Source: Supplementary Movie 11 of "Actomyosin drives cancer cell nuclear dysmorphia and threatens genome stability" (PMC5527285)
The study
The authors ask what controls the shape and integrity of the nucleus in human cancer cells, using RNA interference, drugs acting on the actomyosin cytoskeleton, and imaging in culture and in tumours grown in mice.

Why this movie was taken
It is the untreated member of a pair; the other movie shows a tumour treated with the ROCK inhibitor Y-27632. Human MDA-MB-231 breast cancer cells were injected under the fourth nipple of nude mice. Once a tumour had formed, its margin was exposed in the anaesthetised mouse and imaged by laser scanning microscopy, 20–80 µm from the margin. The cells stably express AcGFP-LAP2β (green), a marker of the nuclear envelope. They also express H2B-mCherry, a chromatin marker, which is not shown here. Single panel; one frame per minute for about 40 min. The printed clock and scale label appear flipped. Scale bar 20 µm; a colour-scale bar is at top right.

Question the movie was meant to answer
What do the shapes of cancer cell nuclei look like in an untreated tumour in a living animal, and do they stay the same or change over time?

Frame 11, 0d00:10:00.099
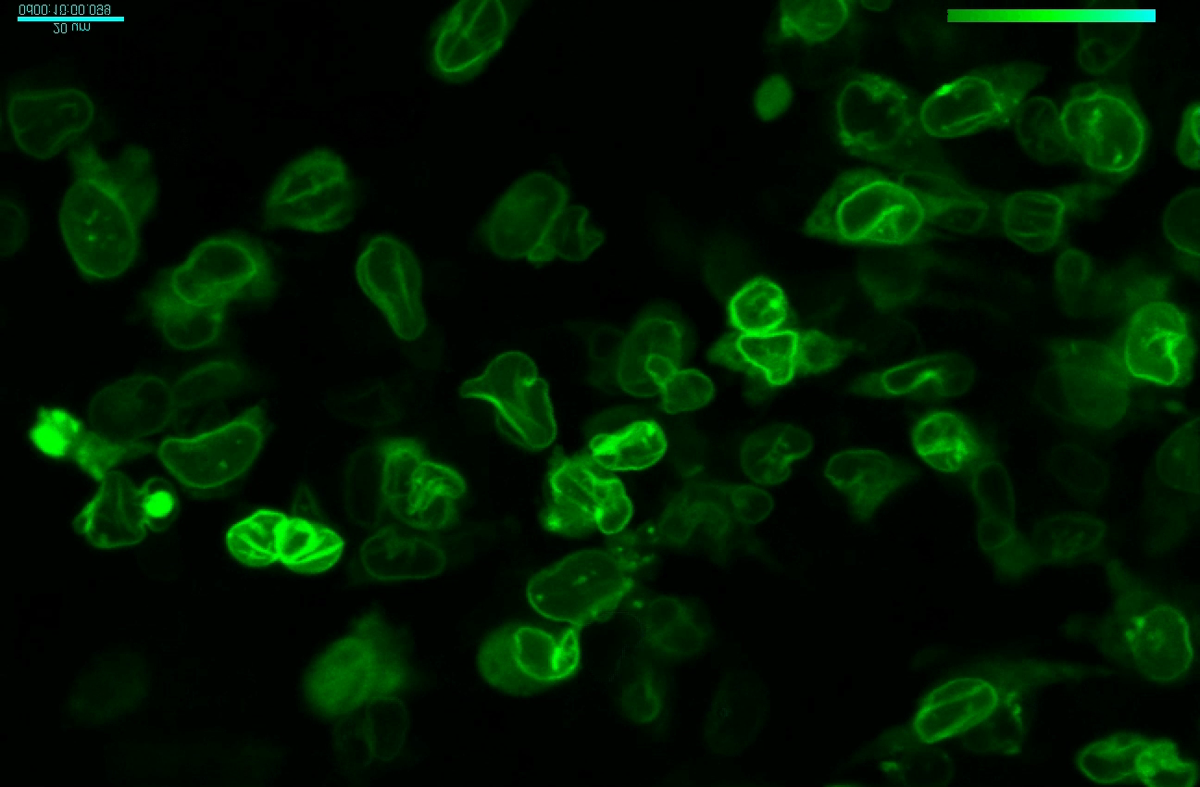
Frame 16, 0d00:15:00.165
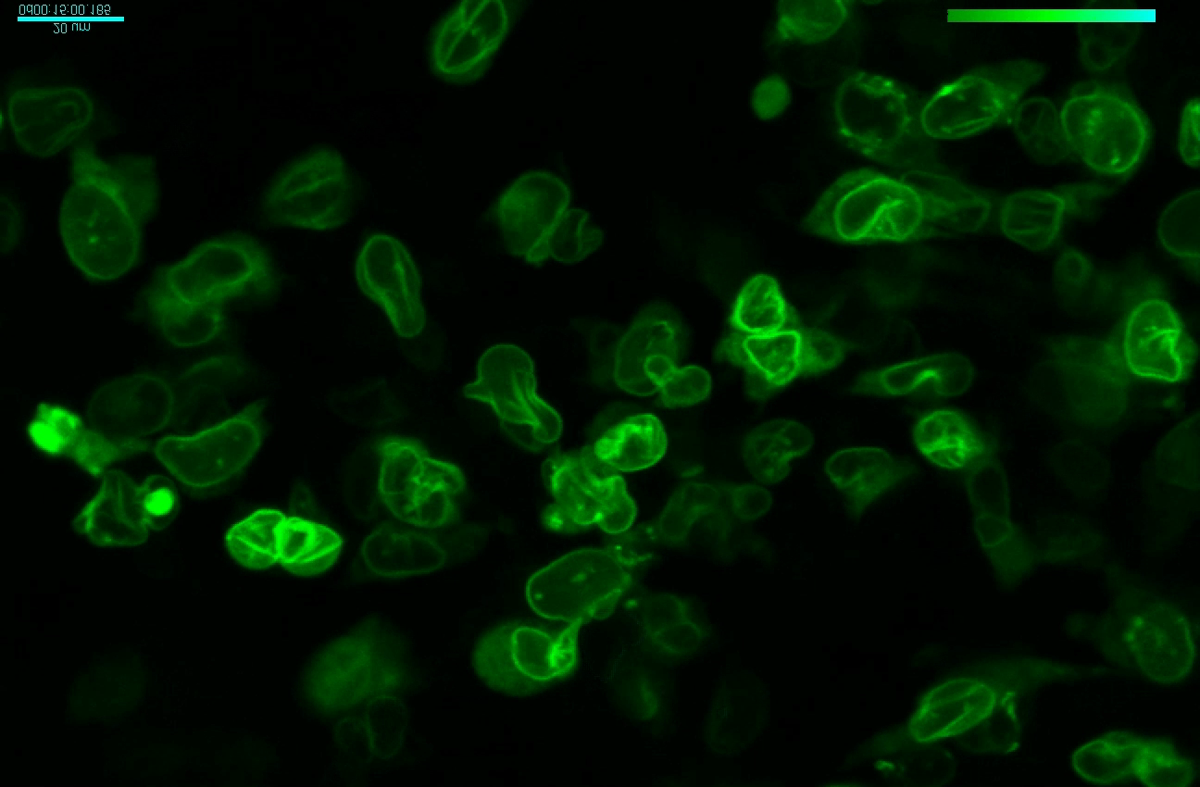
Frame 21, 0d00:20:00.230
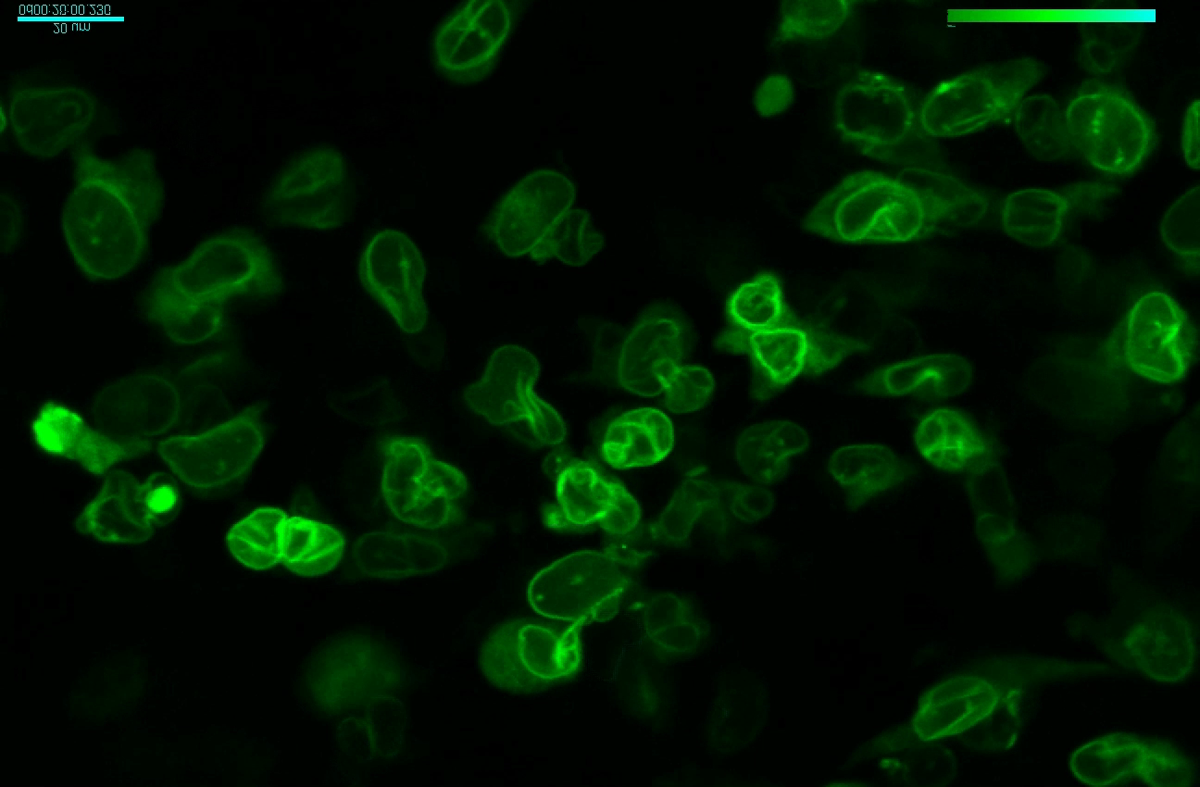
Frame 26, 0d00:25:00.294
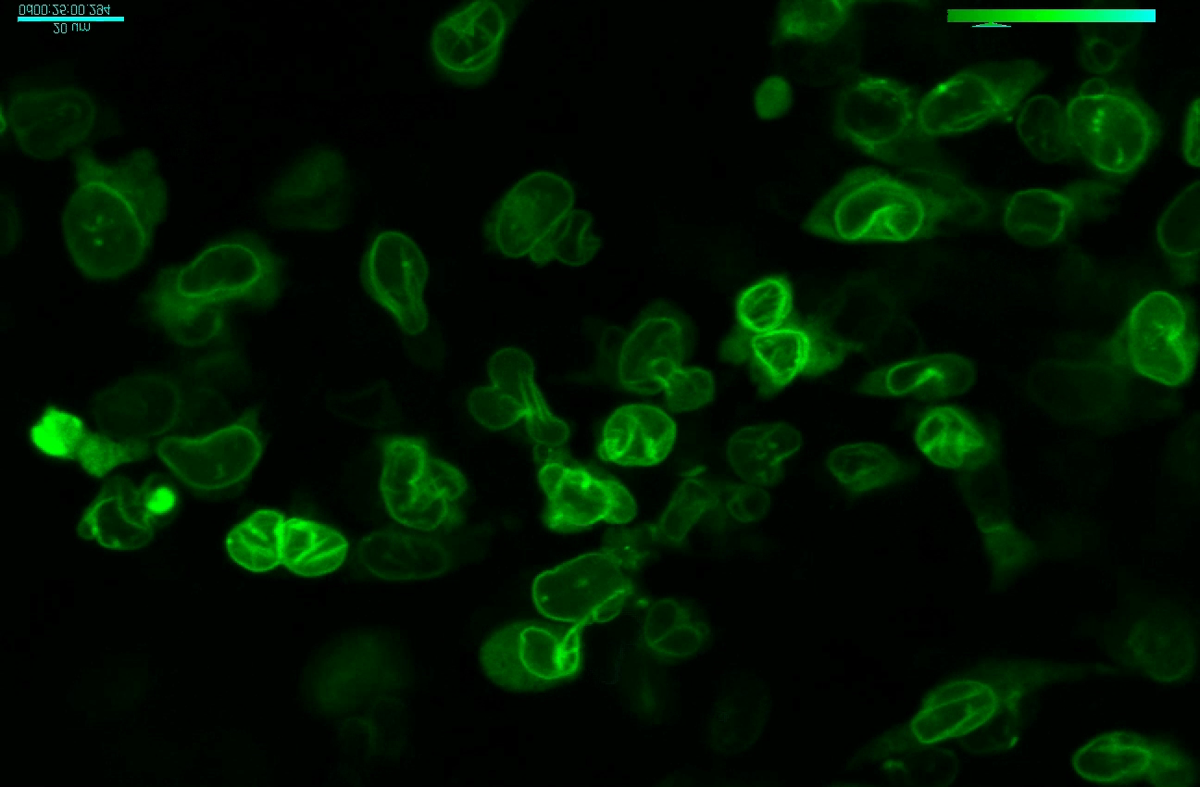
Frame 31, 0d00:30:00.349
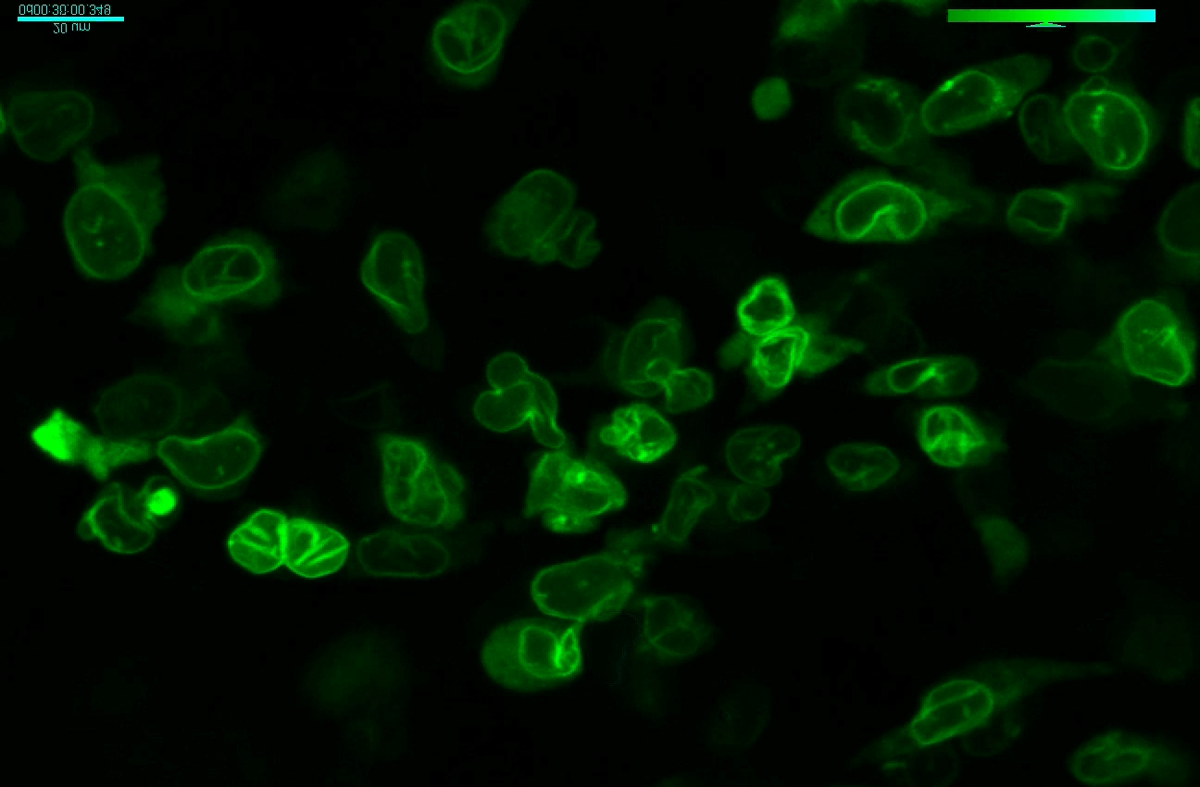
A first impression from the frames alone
Micronucleus-like compartment on a strand appears to be taken back into the main nucleus. Seen: a faint slender process points from the creased nucleus toward the bent nucleus from about frame 13. A small LAP2β-rimmed ring with a bright dot sits there by frames 20-21, stays clear to frame 27, and in frame 28 a wide lobe of the creased nucleus occupies the same place. The notes report H2B in the process and a chromatin strand to the main nucleus. Inference: a tethered, envelope-bound compartment may refill and merge back within minutes, so some objects scored as micronuclei in single images could be temporary nuclear protrusions. Alternatively, the nucleus slid over a separate micronucleus, or the ring left the section.

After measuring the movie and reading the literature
Stalked nuclear bud persists, not visibly swallowed back
In one tumour cell, a small envelope-rimmed pouch of chromatin that seems to hang from the nucleus by a thin strand is real, but when a lobe of the nucleus bulges into its place the pouch can still be seen beside the lobe, so the movie does not show it merging back.

The direct tests of merging, photoconversion and z-stacks through frames 26-41, cannot be run on these files. The test that could be run, alignment of envelope and chromatin channels, came out against merging. All of this concerns one compartment in one cell.

The first reader saw a small ringed body on a strand beside a creased tumour nucleus and suggested the nucleus took it back at frame 28. The body is real; the taking back is not shown. A weak LAP2β ring with a bright dot is present from about frame 17, with a pale crescent from frames 12-13. Movie 10 is a crop of the same field with chromatin. The ring holds H2B at roughly 0.55-0.7 of the nuclear maximum, and H2B runs without a gap to the creased nucleus in frames 20, 25 and 26. The likeliest identity is a stalked nuclear bud or tethered micronucleus with a LAP2β-poor envelope.

From frame 25 a strongly rimmed lobe swells beside it and at frame 28 covers much of its former place, which explains the impression of uptake. Yet at frame 28 two rims remain, and in 6 of 6 frames from 28 to 33 the H2B knob peaks 0.97-1.55 µm outside the strong rim. The reader's refuting condition, persistence beside the lobe, is met for those frames. Several measurements are less kind: the outer rim is a resolved peak in only 1 of those 6 frames, H2B has no deep trough at the lobe rim, the knob dims from frame 27 to 30, and the H2B peak is inside the rim in frame 36 but outside in 38. Slow merging after frame 34 is therefore open, and that the lobe pushes the pouch is untested.

Supplementary Fig. 14a, at 22 min and -3 µm, shows the ring with H2B outside the creased nucleus; at 30 min faint signal lies outside the lobe rim. It separates nuclei the movie shows together, so the movie is probably a projection (inferred). The authors discuss the neighbouring nucleus and, in the passages read, do not mention this compartment. The plots of Supplementary Fig. 13 were not viewed, only the legend.

The nearest paper opened, PMC3206950, shows stalked interphase buds in culture; reabsorbed blebs are also reported (PMC13761373), and micronuclei mostly persist until mitosis (PMC7502055). What is left is one in vivo example.

Separately, in frames 6-7 a similar knob's local H2B drops about tenfold within a minute. Recoil on the stalk is possible, but movement in depth would look alike, and it is one event.

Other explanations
1. Merger with the main nucleus at frames 26-29 (the reader's reading), about 5%. For: H2B is continuous, the knob dims, the outer rim blurs. Against: two rims at 28 and the H2B knob outside the rim in 6 of 6 frames 28-33. Slower merger after frame 34 is not excluded (frame 36 peak inside rim, frame 38 outside).
2. A fully separate micronucleus or debris from another cell, nucleus sliding past, about 10%. For: projection (inferred) can fake a strand. Against: H2B runs without a gap in frames 20, 25 and 26.
3. The ring left the optical section, or belongs to the bent nucleus, or a display change, together about 5%. Against: it is still visible after 28; its H2B is far dimmer than the bent nucleus and it lies in the -3 µm section while the bent nucleus is sharp at 0 µm; no intensity jump.

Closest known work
Nearest: PMC3206950 (opened at keyword passages): cultured COLO 320DM cells, time-lapse of interphase nuclear buds or micronuclei joined to the nucleus by a thin chromatin stalk. Same: chromatin bud on a stalk with altered envelope. Differs: lamin B1-negative buds inside large cytoplasmic blebs, in culture; here a weak LAP2β rim, in a xenograft. Left as new: one in vivo example, nothing in kind.
PMC13761373 (opened at passages): NLS-GFP nuclear blebs; overall about half reabsorbed in interphase in fibroblasts, secondary blebs lasting 1-1.5 h on average in those reabsorbed. Reabsorbed protrusions are thus already reported; cell type, marker and time scale differ.
PMC7502055 (opened at passages): micronuclei mostly persist; reincorporation counted at mitosis.
PMC5527285 (source, opened): transient chromatin protrusion in the neighbouring nucleus.
PMC11883270, PMC8080619 (not opened, search openings only): blebs with reduced DNA density; micronucleus rupture review.

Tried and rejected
Merger at frame 28: rejected for frames 28-33 (H2B peak outside lobe rim 6 of 6), not excluded later (frame 36 inside, 38 outside). Bleaching or display jump: none. Nuclear-body H2B as proof of uptake: rose 347690 to 381367 after frame 6 but drifted to 430477 by frame 12, so unusable as a mass balance. Knob sums and neck-path tracing: contaminated by the lobe from frame 28, so rim profiles were used. Y-27632 movie as control: no H2B, not comparable.

